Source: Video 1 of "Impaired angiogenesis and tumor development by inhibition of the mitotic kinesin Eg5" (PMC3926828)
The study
The authors use chemical inhibitors of the mitotic kinesins Eg5 (KIF11) and Mklp2 (KIF20A) to test what these motor proteins do in endothelial cells, in culture, in embryos and in tumor models.

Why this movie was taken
It accompanies an in vitro angiogenesis assay in which human umbilical vein endothelial cells (HUVECs) are plated on Matrigel and followed over hours. The culture here is probably treated with the Eg5 inhibitor ispinesib; the assay used 5 and 10 µM, but the dose in this movie is not stated. Single panel, greyscale transmitted light, no fluorescent marker. The printed acquisition clock runs from 0:00:32 to 15:01 (read as hours and minutes) over 182 frames, so about 5 min per frame. No scale bar; still images of the assay were taken at 4× magnification.

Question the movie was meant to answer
How do endothelial cells on Matrigel behave and arrange themselves over time when Eg5 is inhibited?

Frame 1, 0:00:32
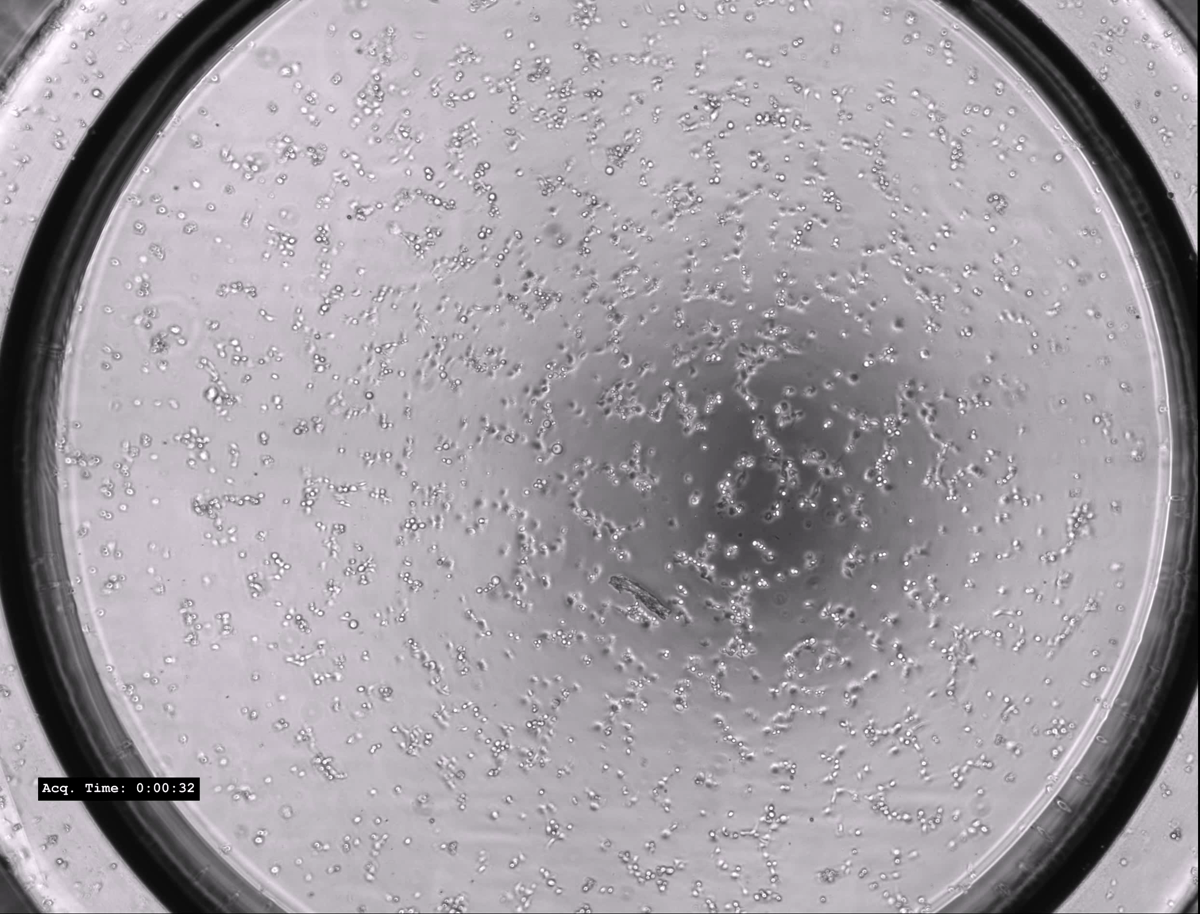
Human umbilical vein endothelial cells have been seeded on Matrigel, a laminin- and collagen IV-rich basement-membrane gel. On this matrix, endothelial cells normally attach through integrins, spread, and pull on the gel with actomyosin until cords enclose open meshes. Time-lapse of untreated HUVECs shows cords arising mainly as cells stretch to connect with neighbours, starting almost at once and with little migration or division (PMC3013101).

That makes the drug test informative. Eg5 is a tetrameric kinesin that slides antiparallel microtubules apart to separate spindle poles, and ispinesib, probably present here, blocks its motor. Dividing cells would be expected to arrest with monopolar spindles, but most cells should be in interphase during a 15-hour assay. A failure to form cords would therefore hint at a role outside mitosis or at toxicity: in lymphatic endothelial cells nanomolar ispinesib slows migration and sprouting, and 200 nM is already toxic to spheroids (PMC12893108), well below the 5 to 10 µM of this assay.

At the start, the cells are not organised. Most are round and refractile, singly or in small clumps and short chains, although slender cells already join some groups around the centre, so attachment has begun. In the paper's companion culture, probably the solvent control, cells at the same clock time are already stretched into strands and thin bridges. The poor spreading here is therefore an early difference between the wells, not merely recent plating, but it does not show mitotic arrest.

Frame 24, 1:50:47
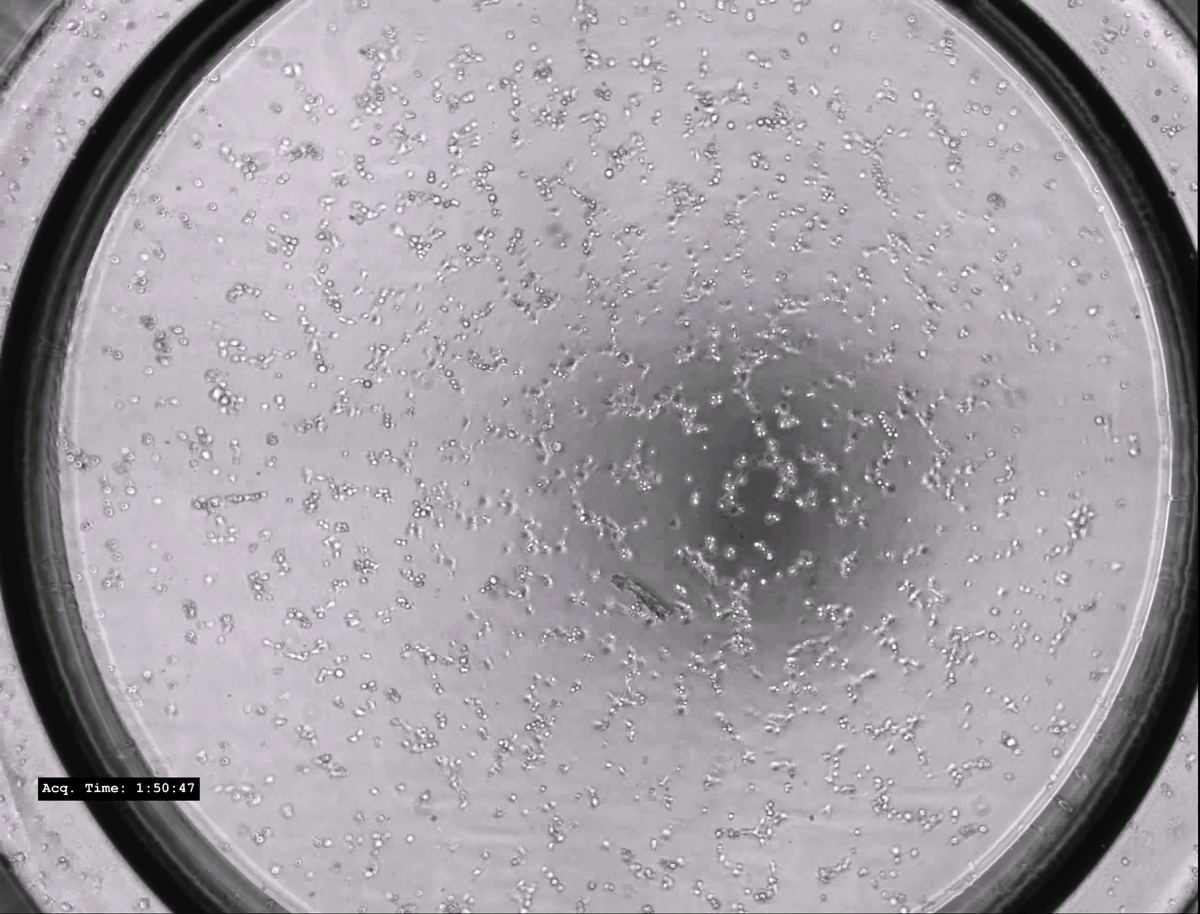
The endothelial cells make local contacts but build no network, and some are already deteriorating. Over nearly two hours neighbouring cells draw closer in places, while most groups stay where they landed. Around the centre, slender cells still link short chains and arcs, so some have gripped the matrix and can pull on it and on one another, probably through integrins, actomyosin and cadherin junctions. Actin-based protrusion and contraction do not directly need Eg5, so this activity could survive ispinesib.

Toward the left well edge the change runs the other way. Ragged clumps darken and turn granular between about 1:10 and 1:50, and a short chain beside one large bright cell shrinks into granular fragments. Blebbing or early death would look like this, as would tight compaction, and neither is mitotic arrest.

Many cells remain round and refractile. In the companion culture, probably the solvent control, spread cells are already joined in strands at this clock time, so a defect in spreading and bridging is more likely here than normal timing. At this magnification, rounded cells still cannot be identified as mitotic.

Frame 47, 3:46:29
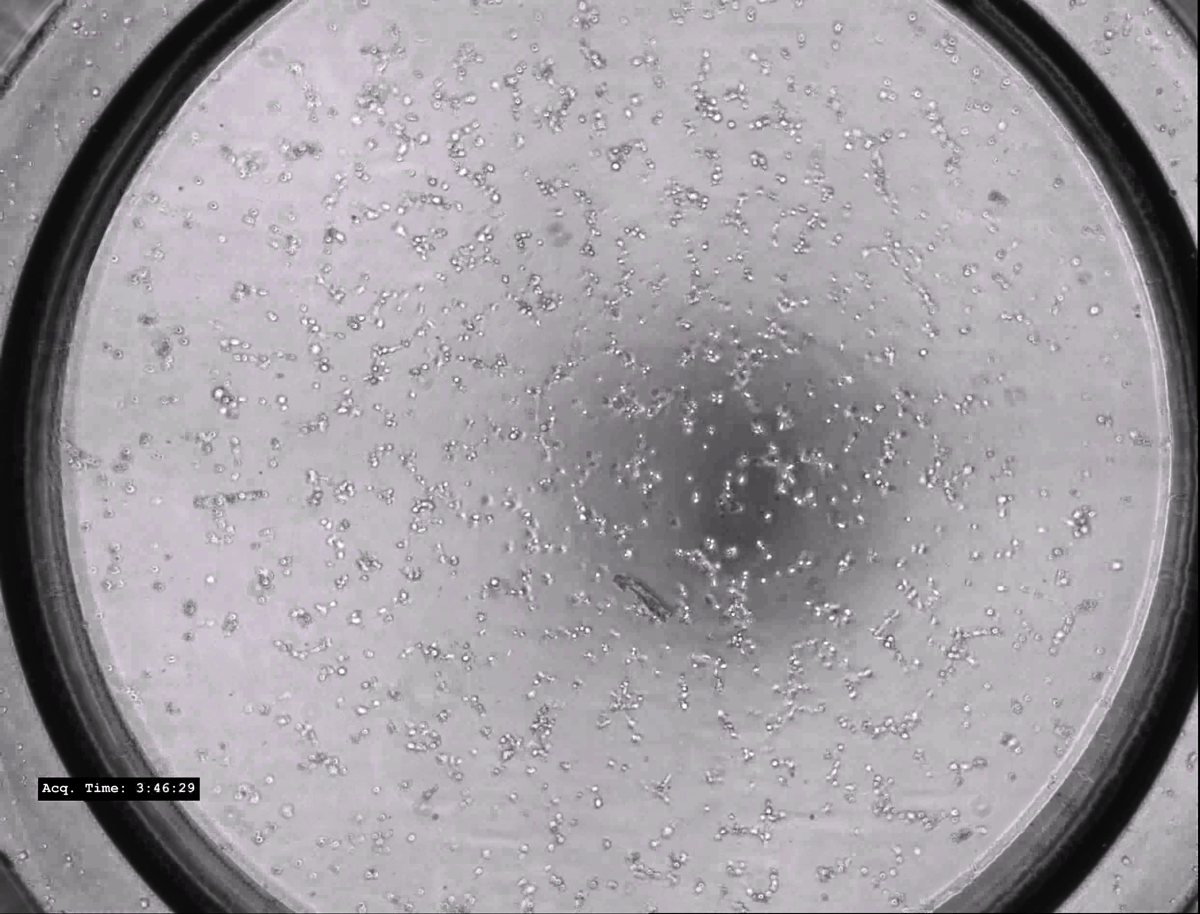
Network assembly has stalled: over almost two more hours, the endothelial cells open no mesh, and links are lost as others hold. A slender beaded strand to the right of the centre breaks apart, and several other chains look more like rows of separate rounded cells, suggesting that some cells have retracted their extensions. Slight loss of sharpness exaggerates the beading. A few slender bridges still stand, including an arched one in the upper centre and a branched chain toward the lower right, so the cells can stretch locally but do not extend these links into a network.

In the companion culture, probably the solvent control, cells at this time are joined in broad strands with the first rounded meshes opening, so this well has failed to keep pace. Cells may still contract against neighbours but fail to sustain polarised protrusions. If ispinesib is present, blocked Eg5 could disturb interphase microtubules that support them; weak adhesion or toxicity would look similar.

Near the arch, an irregular cell within a clump swells, brightens and starts to round up from about 2:50. It could be entering mitosis, where Eg5 inhibition would hold it, or detaching or dying. Widespread rounding without an obvious rise in cell number does not demonstrate mitotic arrest.

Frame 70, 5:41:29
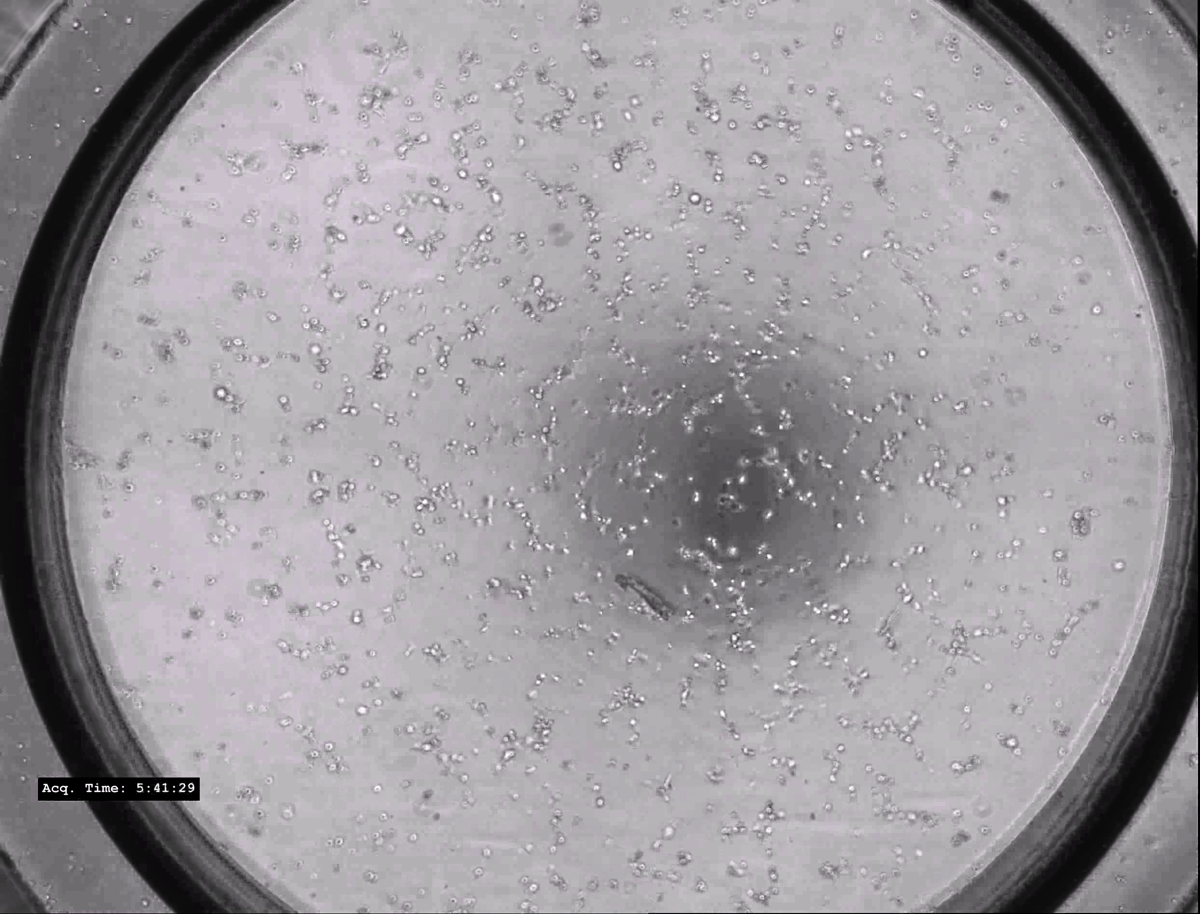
The endothelial cells keep pulling inward locally but lose links they had, so no cord network has formed by almost six hours. In the upper centre, the arched bridge fails within about half an hour: its outer part turns faint and granular near 4:11, and by 4:31 its slender inner leg has rounded into two separate beads. Toward the lower right of the well, a branched group gathers into a tighter knot, while the short chain by the nearby edge keeps its place.

Cell-cell adhesion and actomyosin contraction probably still work in places, whereas extensions long and stable enough to bridge clumps are lost. The companion culture, probably the solvent control, has open meshes bordered by cords by now. That supports a protrusion or adhesion defect, possibly through interphase microtubules if Eg5 is blocked, but does not establish it. Many clumps, including large ones near the edges, are darker and more granular, and sharply refractile cells are becoming scarcer by more than the slight loss of sharpness explains. Declining health therefore stays prominent, and without a viability marker the two cannot be separated.

The upper-centre cell that had begun to round becomes a smooth bright sphere by about 4:00 and stays so for the rest of this interval, without dividing. A stay of more than an hour and a half is long for ordinary mitosis, so arrest is possible, but a detached or dying cell would look the same.

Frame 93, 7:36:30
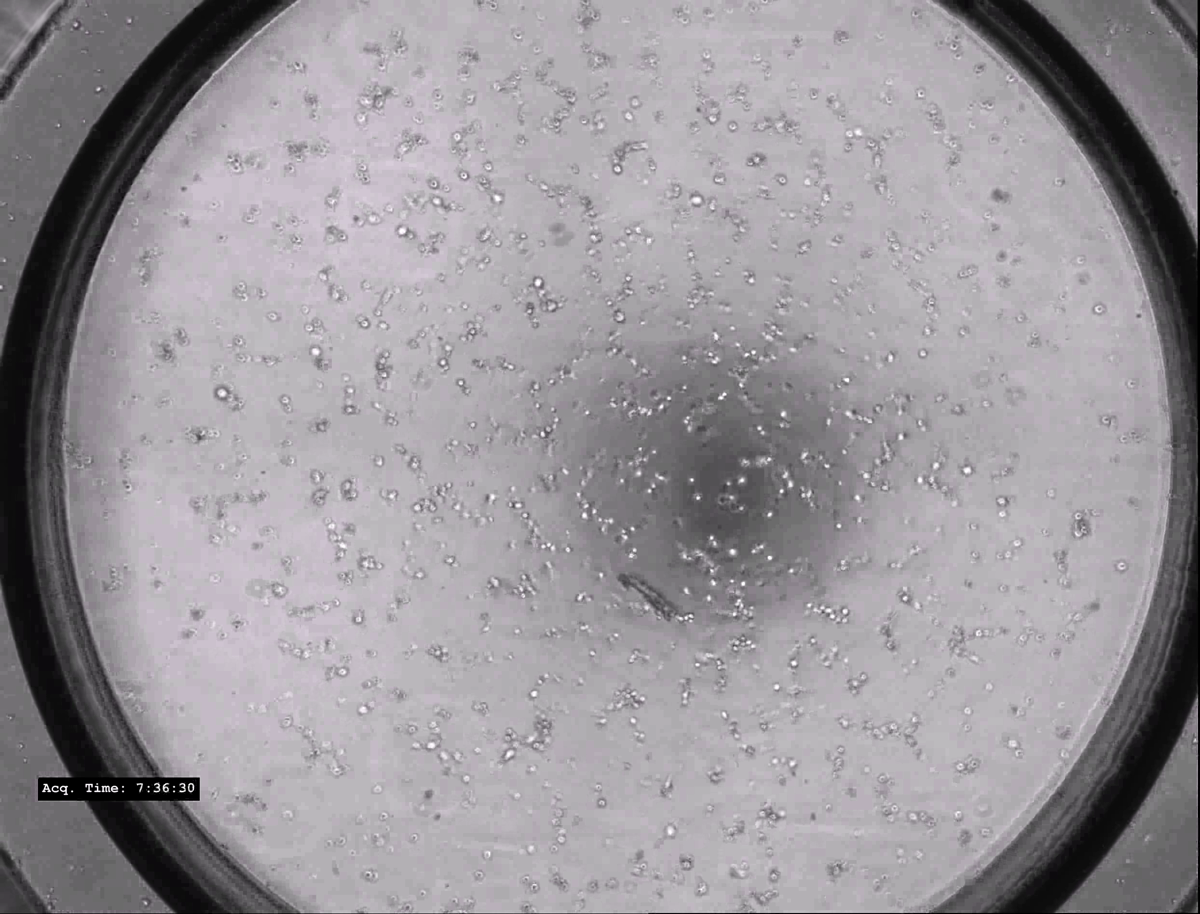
The endothelial cells are still contracting locally, but the chains they had made are loosening, so by seven and a half hours the culture is further from a network. Toward the well edge on the left, a ragged group draws slowly into a small, dense knot, while the ring of cells above it loses continuity. The short chain near the opposite edge, which had held its place until now, also looks more gapped. A few slender cells are visible, but they do not grow into lasting bridges.

Cells probably still pull through actomyosin and cadherin contacts. Without stable, matrix-anchored extensions, that tension would gather a clump or break a weak chain rather than stretch it into a cord. Impaired microtubule support under Eg5 inhibition could explain this, as could poor adhesion or failing health. Most cells remain in place without obvious mass lysis, which argues against rapid, wholesale killing but not slower toxicity.

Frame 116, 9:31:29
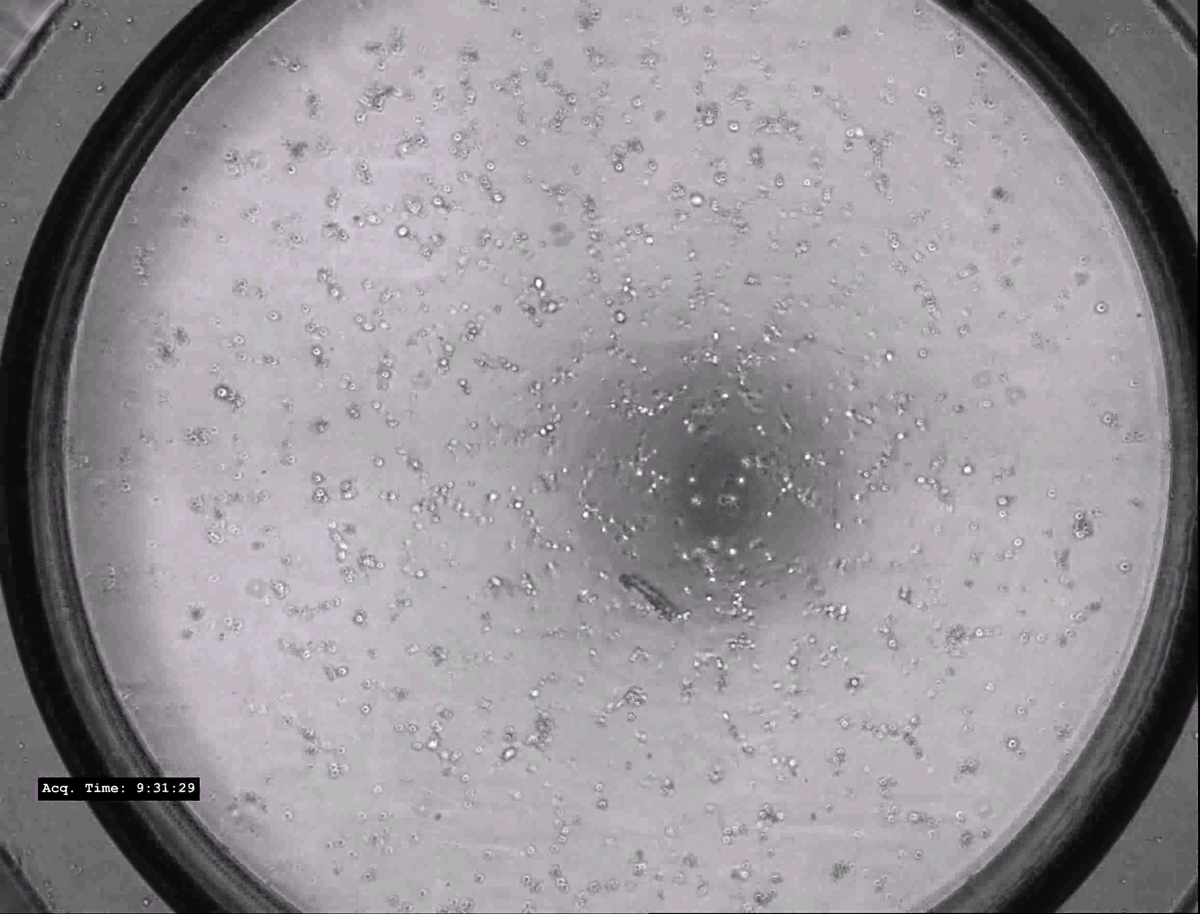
The endothelial cells remain active only within their own clumps, and by nine and a half hours the gel still carries no cords or meshes. Several groups now come apart. Toward the left well edge, a short row of cells keeps its length but stays pale, granular and gapped, with its far end loosening. Just above it, the small knot that had drawn together earlier holds until nearly nine hours, then loosens into a granular group of rounded bodies. In the upper centre, a slender extension beside a clump collapses between about 8:31 and 8:46 into a dark, ragged group. Most other cells barely move.

Even compacted clumps and surviving extensions therefore do not last. Loss of microtubule-supported protrusions under Eg5 inhibition could explain retraction, but an extension that shrinks to granular material and a knot that breaks into small bodies point more to blebbing or death, or to failing cadherin contacts. Sharply refractile cells have also fallen well below their number two hours ago, with little further loss of image sharpness. Slow toxicity is thus more plausible than before, although only a viability marker could confirm it. The companion culture, probably the solvent control, carries a well-defined mesh at this time, so such decline is not what this assay normally shows by now.

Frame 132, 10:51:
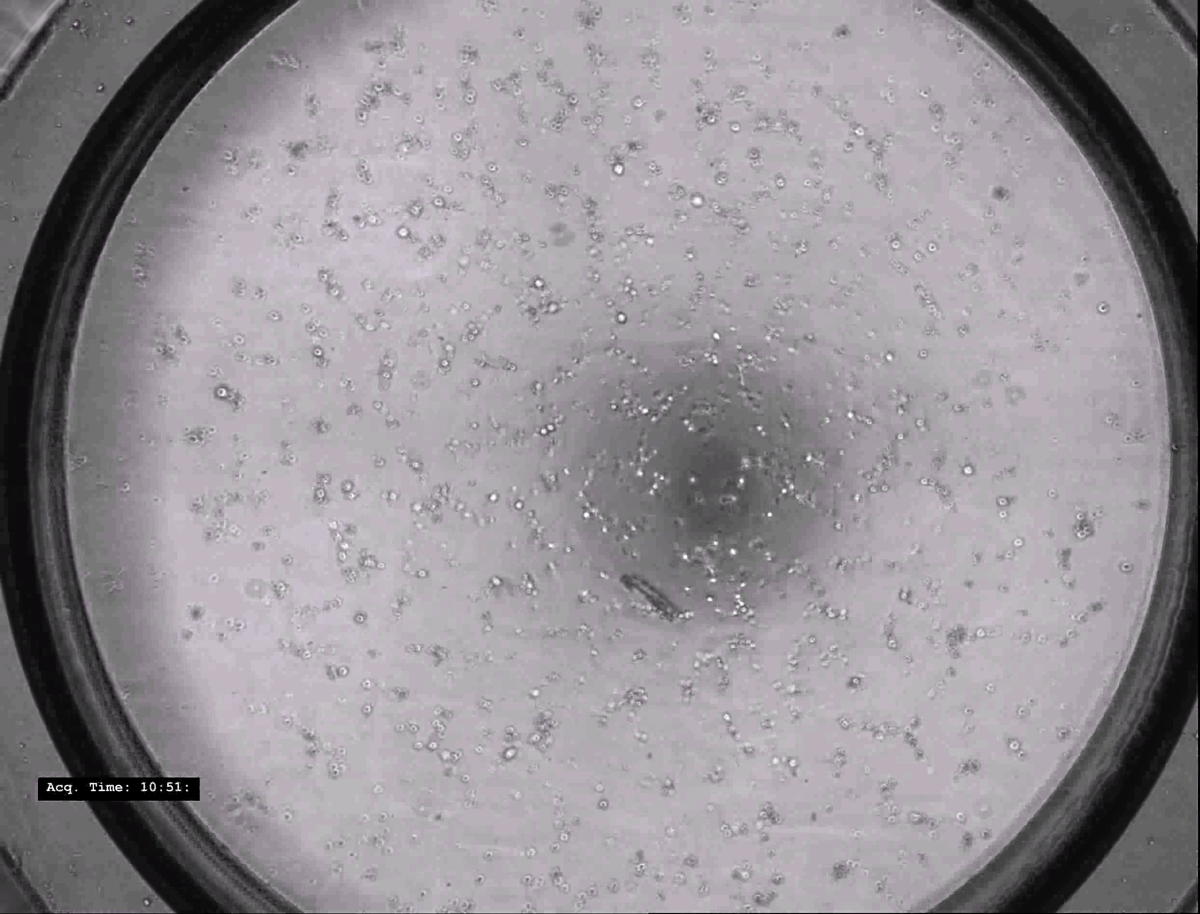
The endothelial cells have largely stopped rearranging: over these 80 minutes almost every single cell and clump keeps its place, and no new bridge crosses the gel. Near the left well edge, the loosened group and the granular row below it neither re-form a chain nor visibly disperse, though shifting light there hides fine texture. This far into the assay, a fixed pattern of isolated clumps is failed network assembly rather than simple delay.

The change that continues is within cells. In the upper centre, two compact rounded groups roughen one after the other into clusters of small granular bodies at about 9:55 to 10:15, without spreading or moving away. Blebbing or fragmentation of dying cells would do this. Blocked Eg5 acting on interphase microtubules could still have prevented protrusion, but it would not by itself explain this breakdown, so slow toxicity gains weight.

Beside them, a round cell that has been spherical since the first frame loses its dark centre and becomes evenly bright again by about 10:20. It is not newly rounding, so entry into mitosis is a poor explanation; a shift in height or a change in a detached or dying cell is more likely. A second, larger bright cell nearby has stayed round since about 4:00 without dividing. That could be mitotic arrest, detachment or death, and there is no chromatin marker to decide.

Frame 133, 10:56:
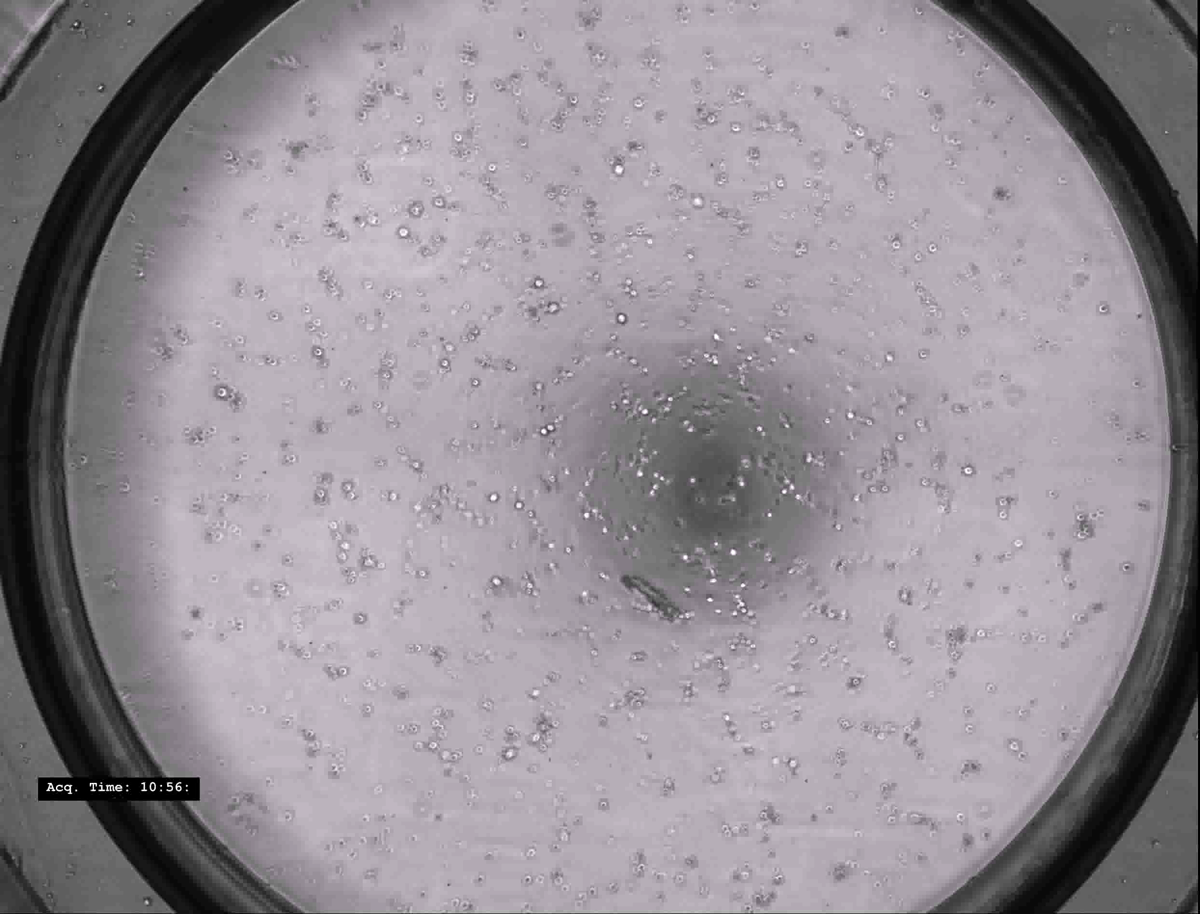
The endothelial cells hold their arrangement over these five minutes: clumps, short chains and single cells keep their places, and no new bridge crosses the gel. Cells around the centre look slightly crisper or more separate, but this change appears across the whole field at once, so it is image quality rather than retraction. An interval this short can only show that no sudden detachment, lysis or collapse occurred; it adds little to the choice between impaired protrusion under Eg5 inhibition and slow toxicity.

The two strongly refractile round cells in the upper centre are unchanged. One has been spherical since the movie began and the other since about 4:00, nearly seven hours, with no visible division. Both have been round far longer than normal mitosis lasts. For the second, whose rounding was visible, a monopolar-spindle arrest is possible, but a dying or detached cell could look the same.

